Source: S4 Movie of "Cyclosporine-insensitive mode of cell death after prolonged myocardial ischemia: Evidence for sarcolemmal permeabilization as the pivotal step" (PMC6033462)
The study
The authors use live confocal microscopy of Langendorff-perfused rabbit hearts to follow two events in individual ventricular myocytes, loss of mitochondrial membrane potential and permeabilization of the cell membrane (sarcolemma), and ask how they are related in injury after prolonged ischemia.

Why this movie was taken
It belongs to the experiments in which hearts were perfused with H2O2 (200, 400, 800 µM steps, 20 min each) to impose oxidative stress. The contraction blocker BDM was present. The view is the surface of the left ventricle, one merged panel. Green is TMRM, a dye retained by polarized mitochondria; orange is YO-PRO1, a normally cell-impermeable nucleic acid dye that brightens on entering permeable cells. The paper says the nature of the small bright orange objects is unknown (possibly dead fibroblasts or other cell types). The field and focal plane can shift slightly. The related figure starts 6 min after the end of 200 µM H2O2; that this movie has the same timing is likely but not stated. No clock or scale bar is printed; 18 frames, interval not given.

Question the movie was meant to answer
After H2O2, do the TMRM and YO-PRO1 signals of the myocytes change, and if so where, when and in what spatial pattern?

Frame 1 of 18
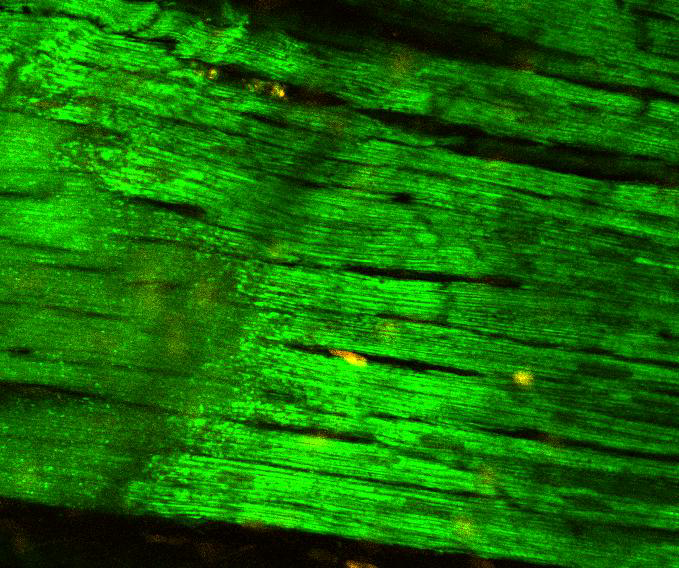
Ventricular myocytes run side by side beneath the left ventricular surface, separated by dark clefts that probably hold capillaries and connective tissue. Their mitochondria lie in rows between the myofibrils. Respiration pumps protons out of the matrix, and the resulting membrane potential drives ATP synthesis and retains TMRM. The sarcolemma normally keeps YO-PRO1 out. H2O2 burdens the antioxidant systems, and in other work oxidative stress can open the permeability transition pore and collapse this potential. The experiment asks whether that happens here, and whether the sarcolemma then fails.

Most myocytes still have polarized mitochondria, since TMRM lies in sharp longitudinal rows. Toward one end of the fibres, though, a group of neighbouring myocytes has diffuse TMRM with scattered bright specks and no clear rows. This haze is dimmer than the rows bordering it but at least as bright as polarized rows farther along, so it is the loss of pattern, not of brightness, that suggests depolarization: mitochondria may have released dye into the cytosol, leaving a few still charged. The ragged edge of this zone cuts across several fibres, which hints at a regional process, but a tilted focal plane could also blur the rows, and one frame cannot settle it.

Myocyte sarcolemmas appear intact even there: no YO-PRO1 clearly fills a myocyte or its nuclei. The few compact YO-PRO1-bright objects, some in clefts, are of unknown identity, possibly dead fibroblasts.

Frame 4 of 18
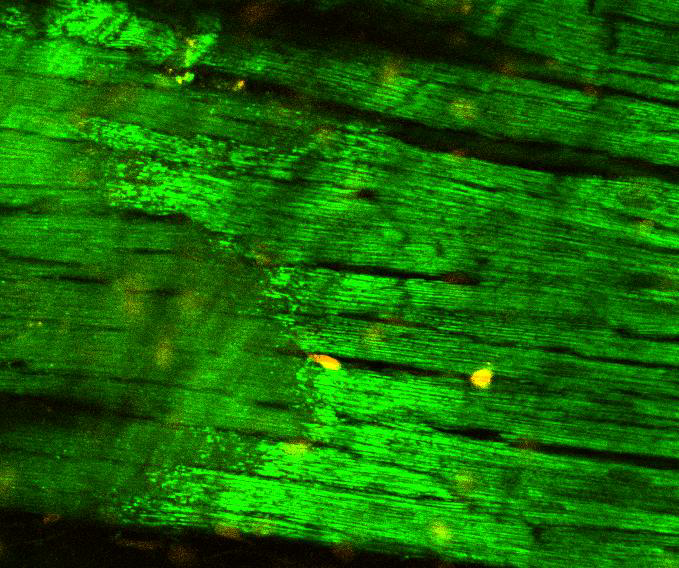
Mitochondrial depolarization is spreading along the fibres into myocytes that were polarized at the start, and the myocytes at its edge are shortening. The edge of TMRM loss began well short of the elongated YO-PRO1-bright object in a cleft and has now reached it. The tissue itself has drawn up: the distance between the two YO-PRO1-bright objects in that cleft has fallen by about 9%, and the stretch just behind the elongated one by nearly a fifth, while the old depolarized zone and the myocytes farthest ahead have kept their length. Shortening explains only a small part of the advance. Because BDM blocks normal contraction, this is probably contracture, as ATP falls or Ca2+ rises; neither is measured here. In other work, pore opening in oxidatively stressed myocytes is followed by rigor contracture (PMC12325465).

At the edge, rows break into isolated bright specks before only diffuse TMRM remains, so mitochondria within a myocyte fail at slightly different times. The clefts behind the edge stay sharp, so a tilted focal plane no longer explains the zone. The advance is uneven between strips. Permeability transition may pass between mitochondria through ROS or Ca2+, perhaps between cells through gap junctions, although staggered failure along a gradient of oxidative stress would look similar.

Depolarized myocytes still show no clear YO-PRO1 filling, and their lingering TMRM is consistent with a sarcolemma that still holds the released dye.

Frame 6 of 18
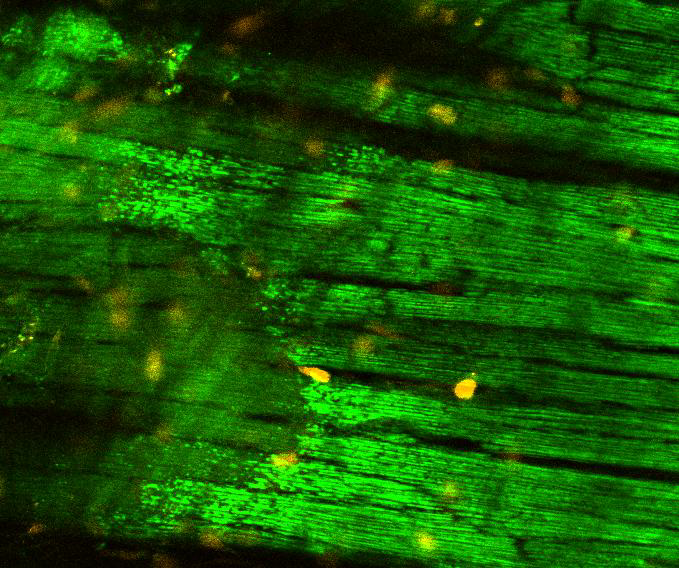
Mitochondrial depolarization now progresses mainly by thinning out the surviving mitochondria within strips already being invaded, while the front itself has slowed. Relative to the elongated YO-PRO1-bright object, the edge has moved only slightly, and shortening of the fibres has slowed with it, which ties the contracture to the same process. In the lagging strips on either side, near-continuous TMRM rows have broken into separate specks with dark gaps, and a patch beside the broad cleft has also begun to fragment. On the far side of that cleft, next to the oldest depolarized tissue, a myocyte has broken into dense specks too, so the cleft is not an absolute barrier. Mitochondria in one myocyte therefore fail one by one or in small clusters, probably as each reaches its own permeability transition threshold, rather than all at once.

Polarized mitochondria bordering the edge hold more TMRM than those farther along the fibres. They may be taking up dye released by failing neighbours, although greater dye loading there, or closer packing in shortened cells, is also possible.

Several blurred YO-PRO1 spots are clearer, but they lie over polarized as well as depolarized myocytes, and focus has shifted slightly. No myocyte has clearly filled, so sarcolemmal failure still does not track depolarization.

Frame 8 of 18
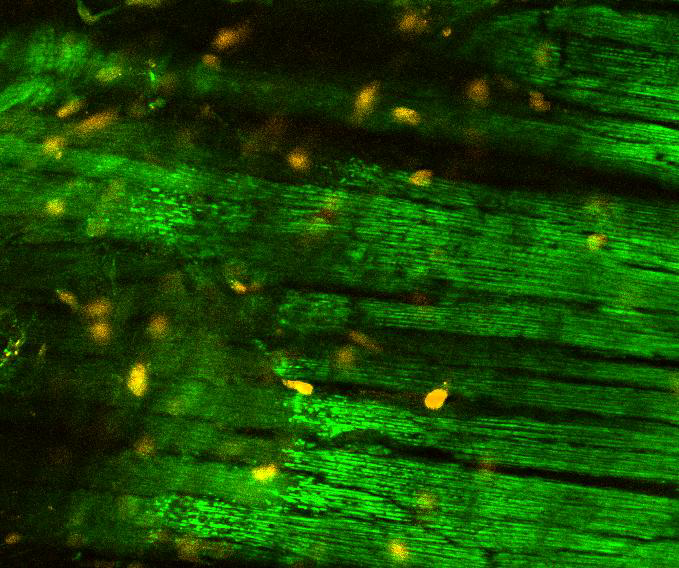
Depolarization is now clearing the pockets of surviving mitochondria behind the leading edge, while the edge beside the elongated YO-PRO1-bright object barely advances. In the upper lagging strip, the dense TMRM specks have thinned to a sparse cluster. In the lower strip, mitochondria next to the compact YO-PRO1-bright object have lost their specks, leaving an island of charged mitochondria farther back. Diffuse TMRM there is brighter than in longer-depolarized tissue, as expected if dye has just entered the cytosol and later escapes slowly.

Myocytes just ahead of this stalled edge have begun to shorten faster again, although many of their mitochondria still hold TMRM in rows or specks. Contracture therefore starts before a cell's mitochondria have all failed, perhaps because ATP is already falling or Ca2+ rising, and it may precede the next advance.

Between the two lagging strips, a short block of myocyte has lost its clear rows while rows persist past a dark gap. The gap may be a cell end, which would mean a junction briefly held back the spread, but that is a guess.

YO-PRO1 objects are sharper, probably because focus shifted, which may also contribute to the overall TMRM dimming. They remain compact and also lie over polarized rows; no myocyte has visibly filled, so there is still no sign that sarcolemmal failure follows depolarization.

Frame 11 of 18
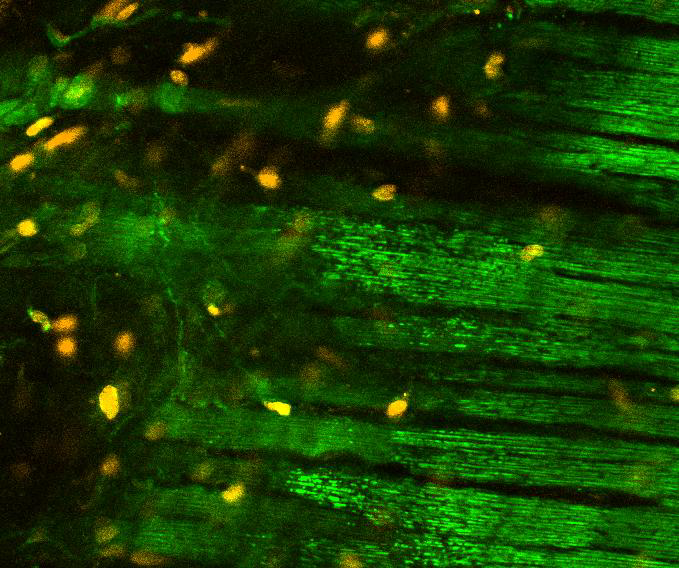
Depolarization now advances in steps that look like whole myocytes failing one after another. In the strip just below the elongated YO-PRO1-bright object, the surviving mitochondria thinned from the already depolarized side and then all lost their dye, leaving a bright, even TMRM haze that is now fading. The haze ends abruptly at intact rows, and that boundary held while it dimmed, so it is probably an intercalated disc. The strip above the two cleft objects has also lost most of its rows, and the block beyond the dark gap, which outlasted its neighbour, now breaks into specks. Gap junctions may relay the failure after a delay, or neighbouring cells may differ in threshold.

Fibres between the two cleft objects are now nearly a third shorter than at the start, and the band of strongest shortening has moved past the compact object, into myocytes whose mitochondria still hold TMRM. Contracture thus travels along the fibres slightly ahead of complete depolarization. In reperfused hearts, contracture can spread through gap junctions, perhaps as Na+ passes and raises Ca2+ next door (PMC12325465); whether that happens here is not shown.

The brightest mitochondria lay within the segment about to fail, which may reflect recapture of dye released inside the same myocyte, helped by closer packing.

The haze faded without YO-PRO1 filling any myocyte, so TMRM probably leaves across a sarcolemma still closed to YO-PRO1. The compact objects look brighter, partly from shifting focus.

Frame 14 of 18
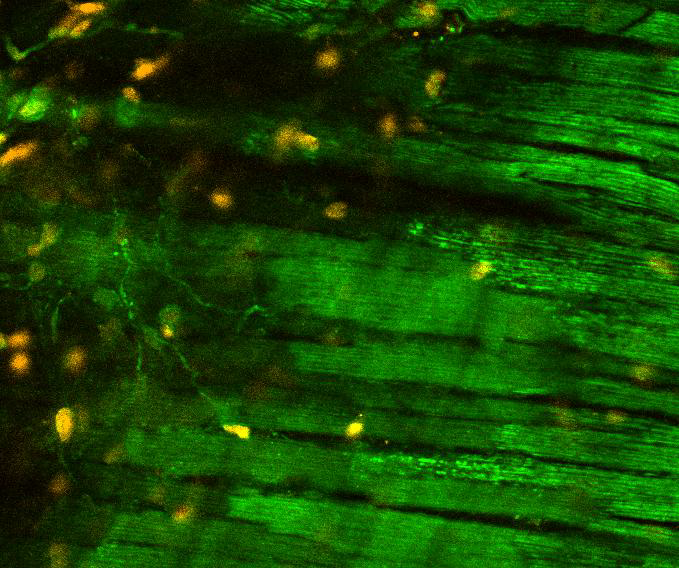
Mitochondrial depolarization has accelerated, sweeping through several myocytes in parallel strips within a few frames, so the earlier slowing was only a pause. The strip above the two cleft YO-PRO1-bright objects, already failing over them, quickly collapses well beyond the compact one. The large island of mitochondria higher up then clears from its depolarized side, and the lower strip also fails, leaving an even TMRM haze. Rows persist farther along the fibres.

The myocyte beyond the presumed intercalated disc is now failing too: its mitochondria break into bright specks, which then vanish starting at that boundary. This fits a signal relayed from the failed neighbour, although a gradient of oxidative stress remains possible.

Most fibres beside the two cleft objects now hold only haze, and the distance between those objects has nearly stopped falling, at about two thirds of its first value. Shortening continues in the myocytes ahead. Contracture thus seems to be a single irreversible event per cell, as rigor would be, with no sign of relaxation.

Haze brightness steps abruptly at transverse edges, probably cell ends, as if each myocyte largely holds its own released dye. Recently failed cells are brighter than long-depolarized ones.

YO-PRO1 still fills no depolarized myocyte, so depolarization is advancing well ahead of any sarcolemmal permeabilization detectable here.

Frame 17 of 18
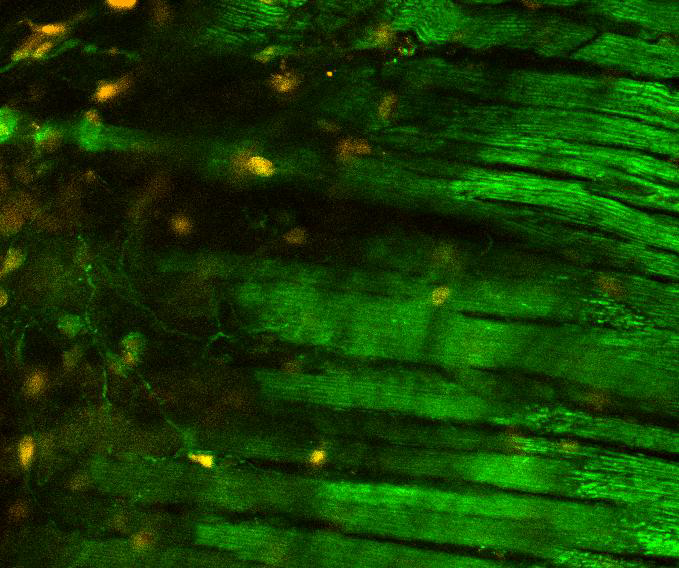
Mitochondrial depolarization keeps travelling along the fibres, with each myocyte repeating the same sequence: TMRM rows break into bright specks, then the specks give way to an even haze. The myocyte beyond the presumed intercalated disc completes its collapse from that boundary outward. Across the cleft that holds the two objects, the next segment breaks into specks behind a sharp transverse edge and by now holds only bright haze, while mitochondria just beyond it fragment. In the upper strip, the fragmenting zone likewise moves away from the YO-PRO1-bright object that it bordered. Fibres that failed earlier hold their shortened length.

This repetition favours relay between end-to-end coupled cells, probably by Ca2+ or ROS, but graded stress could still stagger failure. Across the broad cleft, myocytes keep their rows only farther along; nearer the old zone only haze and a few last specks remain around a YO-PRO1-bright object. Failure there lags well behind the strips on this side, so connective tissue may slow sideways spread without stopping it. Some fixed dark bands across the haze may be shadows of overlying vessels, so not every transverse edge need be a cell end.

Even long-depolarized myocytes show no clear YO-PRO1 filling, so their sarcolemmas still appear to exclude it.

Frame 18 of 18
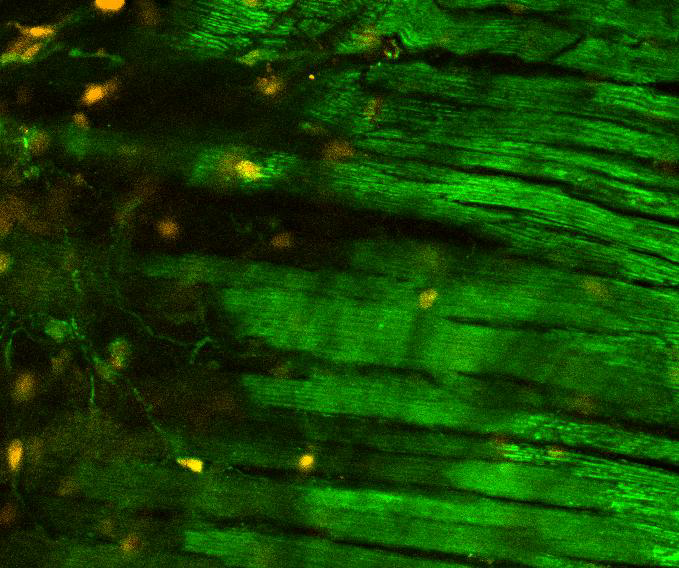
Depolarization is still travelling along the fibres as the movie ends. In the upper strip, beyond its compact YO-PRO1-bright object, the fragmenting mitochondria have lost their specks to even TMRM haze, and a few specks now lie farther along. In the two lowest strips the edge between haze and specks also moves away from the older depolarized zone. The strip between keeps a mixed patch of specks and short rows, so neighbouring myocytes still fail on their own schedules.

Across the broad cleft, myocytes farther along keep their rows, although those nearer the old zone had already failed. This supports slow rather than absent sideways spread, though less stress there would also explain it. Specks and rows near its YO-PRO1-bright object look clearer, but focus and field shifted, so this is probably a different depth rather than repolarization.

No depolarized myocyte has filled with YO-PRO1, and none of the shortened fibres has visibly relaxed. Over this movie, mitochondrial failure and contracture spread together, mainly along fibres, without detectable sarcolemmal permeabilization. Whether permeabilization follows later, or whether Ca2+, ROS, ATP loss or a stress gradient sets the order, remains open.

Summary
Polarized mitochondria hold TMRM in rows between the myofibrils, and an intact sarcolemma excludes YO-PRO1. At frame 1, depolarization has apparently already begun in myocytes at one end of the fibres. By frame 4 its edge has advanced to the elongated YO-PRO1-bright object in a cleft. It slows through frames 6–8 while surviving mitochondria behind it fail singly or in clusters. By frame 11 whole segments collapse in steps. Failure then accelerates, and by frame 14 several parallel strips hold only haze. By frame 18 most strips between the broad cleft and the lower edge of the view have failed, while across that cleft rows persist only farther along. Each segment passes from rows to specks to a haze of released dye, which later fades. The fibres also shorten as the edge passes: the two objects in one cleft end about a third closer together, most of it before their fibres become haze. Shortening slows when the edge slows and moves on with it, so this is probably contracture despite BDM. Permeability transition relayed by ROS or Ca2+ could explain the order, but so could graded stress. The interval is unknown, so no speed can be given; the start was probably 6 min after 200 µM H2O2.

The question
The movie answers partly. TMRM clearly changes: myocyte mitochondria depolarize progressively from an existing zone, mainly along the fibres, unevenly between strips and often stopping at transverse edges (frames 1, 6, 11, 14, 18). Frames 11 and 14 show this best, measured against the YO-PRO1-bright objects because the field shifts and the fibres shorten. YO-PRO1 does not clearly fill any myocyte, even long after depolarization, and its faint signal over the depolarized zone does not rise; in the paper's reperfusion movies, permeable myocytes fill unmistakably. Compact YO-PRO1-bright objects become more numerous by frame 11 and dim abruptly at frame 12, so focus contributes much of this; their identity is unknown, so I cannot exclude that some are myocyte nuclei. The movie therefore supports depolarization without detectable sarcolemmal permeabilization, but shows neither later permeabilization nor the mechanism of spread.

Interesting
1. A band of shortening travels along the fibres with the depolarization edge, beginning in myocytes that still hold TMRM and ending once they are haze (frames 1–4, 8–11). ATP loss may cause rigor, or a Ca2+ rise may drive both contraction and mitochondrial failure. In other work pore opening precedes rigor contracture (PMC12325465). Sure of the shortening, unsure of the cause. Test: image Ca2+ and ATP with TMRM, and block gap junctions.

2. Mitochondria gain TMRM before failing: some rows farther along nearly doubled in brightness as the edge approached (frames 9–15), while older tissue faded. They may recapture dye released nearby, be hyperpolarized, or be packed closer by shortening. Moderately sure of the rise; focus contributes. Test: add a potential-independent mitochondrial label and depolarize one spot with a laser.

3. Neighbouring segments keep different haze brightness across abrupt transverse edges (frames 14, 18). Gap junctions may have closed, or may pass little TMRM, while still delaying or relaying failure. Moderately sure of the edges, less of the cause, since vessel shadows can mimic them. Test: label intercalated discs and photobleach one cell's haze.

